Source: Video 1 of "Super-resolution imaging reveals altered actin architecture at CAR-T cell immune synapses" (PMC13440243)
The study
The authors image filamentous actin (F-actin) in T cells activated on glass-supported lipid bilayers that carry proteins in place of a target cell, and compare T cells carrying chimeric antigen receptors (CARs) with untransduced T cells stimulated through their own T cell receptor.

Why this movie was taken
It adds live imaging to snapshots of fixed cells and is the reference condition, untransduced Jurkat T cells without a CAR. The bilayer carries anti-CD3, anti-CD28 and ICAM-1. Cells were labelled with SiR-actin, a far-red dye that binds F-actin, shown in greyscale (brighter means more signal). Single panel, basal plane where the cell meets the bilayer, spinning disk super-resolution (SoRa) microscope, 37 °C. Cells were added and recording began immediately. The printed clock, apparently min:s, runs from 00:00 to 09:00. The caption gives 10 s between images, but this file's 28 frames imply about 20 s per frame. Scale bar 5 µm.

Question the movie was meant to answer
How do the F-actin distribution and the outline of the contact area change over time when an untransduced T cell meets a stimulating bilayer?

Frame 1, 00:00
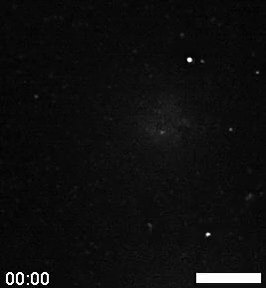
The system is a Jurkat T cell about to build an immune synapse on a bilayer standing in for a target cell. Anti-CD3 engages the T cell receptor complex, anti-CD28 supplies costimulation, and ICAM-1 binds the integrin LFA-1. In other T cells on such surfaces, receptor signalling through Lck, ZAP-70, LAT and SLP-76 activates Rac, WAVE2 and Arp2/3. Branched actin then pushes the margin outward, and retrograde flow with myosin II contraction carries filaments and receptor clusters inward, typically leaving a peripheral F-actin ring around an actin-poor centre. SiR-actin shows whether this cell, lacking a CAR, follows that course, giving the baseline for CAR-T synapses.

At this moment the cell has probably only just touched down or is still settling. Its F-actin gives a faint, blurred patch about 3–4 µm across, with slightly brighter grains but no sharp margin, lamellipodium or ring, and it emerges clearly only after brightening. The haze could be cortical actin slightly above the focal plane, or the first microvillar tips reaching the bilayer; one frame cannot separate these. The sharp, isolated puncta outside the patch are probably dye aggregates or debris rather than actin structures of this cell, so spreading has not visibly begun.

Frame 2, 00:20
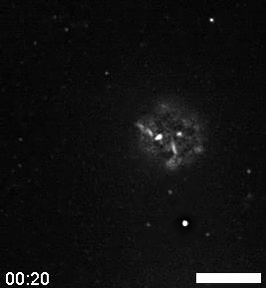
The cell has now made real contact with the bilayer and is starting to organise cortical actin there. The blurred haze has become a sharp, patchy F-actin footprint about 5 µm across, although part of that gain is simply the cell settling into the focal plane. Inside it, a dim mesh with dark gaps carries two bright foci and several rods up to about 1 µm long. The rods are probably microvilli or short filopodia pressed flat, their parallel bundles binding much SiR-actin. The foci could be microvilli seen end-on or local actin polymerisation. WASP builds such foci at receptor microclusters in primary T cells, but they were not detected in Jurkat cells on a similar bilayer [PMC4355629], so that reading is the weaker one here; no receptor is labelled.

Broader, softer patches at parts of the margin may be the first Arp2/3-driven protrusions, but the edge is uneven, with no continuous lamellipodium or ring. The puncta outside the cell appear and fade independently of it, which supports reading them as debris.

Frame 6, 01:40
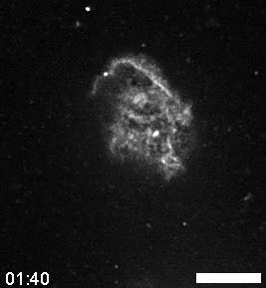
The cell has switched from attaching to spreading, and it spreads unevenly. Its contact grows from about 5 µm across to roughly 10 by 7 µm, nearly tripling in area, and a dense F-actin mesh fills the formerly patchy footprint. This fits receptor and LFA-1 signalling driving Arp2/3 branching, though neither is labelled.

On the most advanced side, a thin F-actin arc appears nearly 3 µm ahead of the footprint by 01:00, across an actin-poor gap, and brightens almost in place. This suggests that membrane got there first, probably as a bleb whose cortex was rebuilding; a ruffle edge settling onto the bilayer is also possible. By 01:40 mesh partly bridges the gap, so the arc belongs to this cell, and a feathery band extends up to about 1 µm beyond it, probably a new lamellipodium.

One bright focus stays put while others fade, so sustained inward transport is not evident here. The centre remains actin-rich, without a closed ring.

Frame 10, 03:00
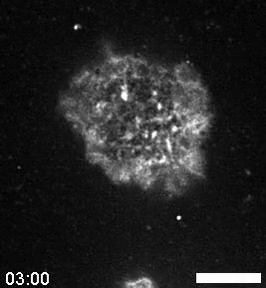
The cell spreads steadily, gaining about 35 µm² per minute, as Arp2/3-type lamellipodial protrusion probably takes over most of its margin. By 02:20 a broad, feathery band of fine F-actin has grown well beyond the arc, which stays within about 0.2 µm of its place as a line inside the contact, breaks up and is no longer recognisable at 03:00. That fits a temporary cortex, overtaken and dismantled, better than the cell's advancing front. The lagging sides then fill in, making the contact rounder, about 11–12 µm across. Only the formerly leading margin stalls, retracting slightly by 03:00 and leaving a small spike, while the other sides make up the area.

Inside, the mesh has loosened relative to the margin, an early step towards an actin-poor centre, but no clear ring exists. Bright foci multiply from 02:20. One focus and a nearby rod hold position throughout, suggesting local anchorage or polymerisation; a few foci near the old arc shift slightly inward, which only hints at retrograde flow. A second cell is landing nearby.

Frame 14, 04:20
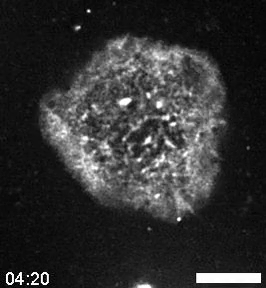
The cell is now spreading on nearly all sides, at its fastest for the interval as a whole. Its contact grows from about 11–12 to roughly 14 µm across, about 40 µm² per minute, easing only after 04:00. A stationary speck on the bilayer confirms real advance: the margin covers about 1.5 µm and reaches it. By 03:20 a thin, faint sheet grows beside the earlier spike, then fills with F-actin mesh, as expected of Arp2/3-driven protrusion followed by denser branching. Notches between lobes fill, smoothing the outline.

The interior is thinning unevenly. Actin-poor gaps widen just off centre, beneath a curved bundle 3–4 µm long that persists from 03:20, perhaps filaments aligned by myosin II or formins. A denser, feathery peripheral band is clearest on one flank, so the ring is incomplete.

The brightest focus turns and creeps about 0.5 µm inward, and F-actin behind the margin nearest it also drifts inward, at roughly 5–8 nm/s, while foci elsewhere barely move. Retrograde flow has therefore probably begun on that flank, and 20 s sampling could miss faster flow at the edge. Some rods vanish within one frame, suggesting rapid turnover or membrane lifting away.

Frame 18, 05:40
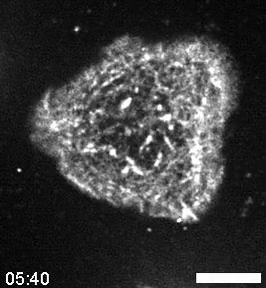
The cell has shifted from spreading nearly all round to spreading through lobes, while F-actin reorganises behind them, and its area gain drops to about a third, near 13 µm² per minute. Two lobes each advance about 1 µm, stretching the contact to 16–17 µm along its long axis; the flanks between them stall, leaving a three-cornered outline. At the larger lobe, a thin rim brightens by 05:00, the actin-poor pocket behind it fills with mesh, and a feathery band then grows beyond it while the rim barely moves. This resembles the early arc's fate, so outgrowth ahead of a dense cortex may recur here.

Behind the margin, denser F-actin accumulates on this side, a more ring-like but still incomplete pattern. Facing a stalled flank, streaks now run parallel to the edge and slide inward at about 5–8 nm/s. They resemble the formin-built, myosin II-organised arcs that flow inward in other Jurkat synapses [PMC5560663], though neither protein is labelled. Slower inward drift, averaging about 4 nm/s, affects the outer 3–4 µm around most of the contact. The central bundle peaks near 05:00, then breaks up, so it was transient. The main foci mostly hold position, one turning in place, so this slow retrograde flow fades before the centre.

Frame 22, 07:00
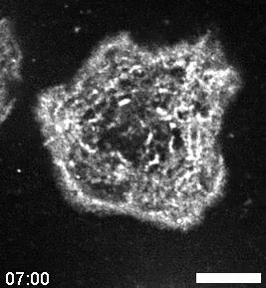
The cell gains area only slowly now, about 8 µm² per minute; some sectors pull in while others resume spreading. The two lobes that led earlier falter: one, facing another cell that is settling beside it from 06:00, pulls back slightly, and the broad one loses up to about 1 µm on one side and narrows into a spike and a blunt bump separated by a notch, probably as adhesion or Arp2/3-driven protrusion weakens locally. The stalled flank between the first lobe and the opposite corner restarts. Its thin rim thickens by 06:20 into a dense band that creeps outward more slowly than the margin, so a feathery fringe widens to about 1 µm beyond it, again placing outgrowth ahead of denser F-actin. Nearby, the margin passes the bilayer speck.

Inside, an actin-poor strip opens behind this band and the off-centre clearing widens, so the ring is more evident but still incomplete. Foci beside the clearing link into a curved bundle at 06:20, which thins and breaks by 07:00. The earlier edge-parallel streaks break into gapped mesh, but remnants keep moving inward, and F-actin across the outer 3–4 µm drifts centrally at about 3–4 nm/s. The main focus only rotates and the clearing shows no net drift, so retrograde flow is peripheral. New parallel streaks face another flank.

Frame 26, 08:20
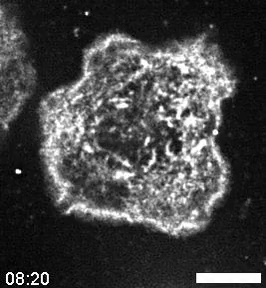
The cell still expands slowly, about 8 µm² per minute, with gains well above its losses, while F-actin concentrates into a narrow rim along two flanks. On the flank that had just restarted, the dense band shifts outward by about 0.8 µm into its former fringe and the margin advances nearly as far, so a feathery zone of about 0.8 µm remains ahead of it. Arp2/3-driven protrusion and filament bundling, possibly by myosin II, may be keeping pace there. The lobe facing the neighbouring cell draws back slightly as that cell spreads alongside, perhaps because space is limited.

From 07:40 a rounded lobe swells about 1 µm at another corner, thin-rimmed and actin-poor inside, resembling a bleb, while its neighbouring flank pulls in. Behind it, a row of foci becomes a straight bundle 4–5 µm long that slides inward by about 0.5 µm, then partly fades.

The clearing and the pocket behind the rim persist, so the pattern is ring-like but off-centre, with a break at one corner. The parallel streaks on the far flank dissolve. F-actin in the outer 3–4 µm keeps drifting inward at about 3–4 nm/s, but the main focus stays put and a rod bordering the clearing drifts about 0.5 µm outward, so this flow does not carry the central structures.

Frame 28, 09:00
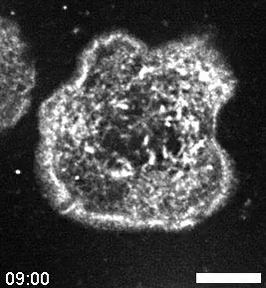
The cell continues its modest outgrowth, its contact gaining about 3% in 40 s, without closing its F-actin rim. On the flank with the sharpest rim, the margin moves about 0.4 µm outward and the dense band about 0.2 µm; on the flank across the adjoining corner, a soft fringe grows about 0.5 µm beyond a band that barely moves. This is probably Arp2/3-driven protrusion ahead of a bundled cortex. That corner pulls back by about 0.5 µm as the shallow notch beside it fills, rounding that side. Another notch deepens slightly into a smooth, thin-edged curve, suggesting tension between adhered sectors; local loss of adhesion is also possible.

The bleb-like lobe gains a thicker rim and internal mesh, while the straight bundle behind it shortens to a bright patch. The clearing persists with few foci inside, and the main focus and nearby rods largely hold position, although F-actin nearer the margin still drifts inward at about 3–4 nm/s.

By 09:00 this untransduced cell has a lobed contact about 16 µm across. A crisp F-actin rim runs along roughly half the edge and broader mesh lies along the rest, around an uneven, actin-poor centre with about half the rim's signal. Slow retrograde flow occupies the outer zone and nearly stops at that centre.

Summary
This untransduced Jurkat cell, stimulated by anti-CD3, anti-CD28 and ICAM-1, builds a synapse by spreading a protrusive F-actin margin while thinning F-actin behind it. In other T cells, receptor and integrin signalling drives Arp2/3 branching at the edge and myosin II organises filaments inside; neither was labelled here. At 00:00 the cell gives only a blurred haze, probably just landing. By 00:20 it has a patchy footprint about 5 µm across. It spreads unevenly by 01:40, with a thin arc ahead of the main mesh, then nearly all round, at 35–40 µm² per minute, to about 14 µm by 04:20 as the interior loosens. From about 05:00 it advances by lobes, and growth falls to about 8 µm² per minute from 05:40, without stopping. F-actin concentrates in a peripheral band while an off-centre clearing persists. By 09:00 the contact is about 16 µm across and lobed, with a crisp rim along roughly half its edge. From 04:20, F-actin in the outer 3–4 µm drifts inward at about 3–4 nm/s, while central foci stay nearly still; 20 s sampling could miss faster flow.

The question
The movie partly answers the question. F-actin distribution changes from a patchy, actin-rich footprint (00:20–01:40), to a broad mesh with a loosening centre (04:20), to a dense but discontinuous peripheral band around an uneven, actin-poor centre (07:00–09:00). The outline starts irregular, becomes rounder by 04:20, turns three-cornered by 05:40, and then remodels into broad lobes separated by notches. The course is clear for this cell. Whether it is typical is not, because only one cell is followed in full, and recording ends while its edge still moves. The movie contains no CAR-T cell, so it cannot show a difference from one.

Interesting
1. The cell repeatedly grows beyond a dense F-actin band. The band barely moves at 01:40 and 05:40, but on another flank it follows the margin outward by more than 1 µm from 06:20 to 09:00. Membrane may advance by blebbing or lamellipodia ahead of a cortex that is then dismantled, or carried forward and reinforced. The repetition is clear, the mechanism uncertain. Imaging membrane and F-actin every 1–2 s, with Arp2/3 (CK-666) or myosin II inhibition, would separate these.

2. Peripheral F-actin creeps inward, fastest (about 5–8 nm/s) in edge-parallel streaks, yet interior foci hold position for minutes and the main one, after moving about 1 µm inward by 05:00, mostly turns in place. The foci may be anchored actin or pressed microvilli; WASP-built foci are less likely, as they were not detected in Jurkat cells [PMC4355629]. I am fairly sure of the difference in movement, though not that each focus is the same structure throughout. Receptor microclusters in other Jurkat cells move at about 46 nm/s [PMC12936205], so co-imaging receptor, myosin II and F-actin every 1–2 s would show whether a faster flow was missed.

3. One notch deepens into a smooth, thin-edged concave margin by 09:00, perhaps a contractile cable under tension between adhered sectors. Confidence is low, since local adhesion loss could look alike. Laser cutting should make a tensed edge recoil; LFA-1 and myosin II imaging would help.

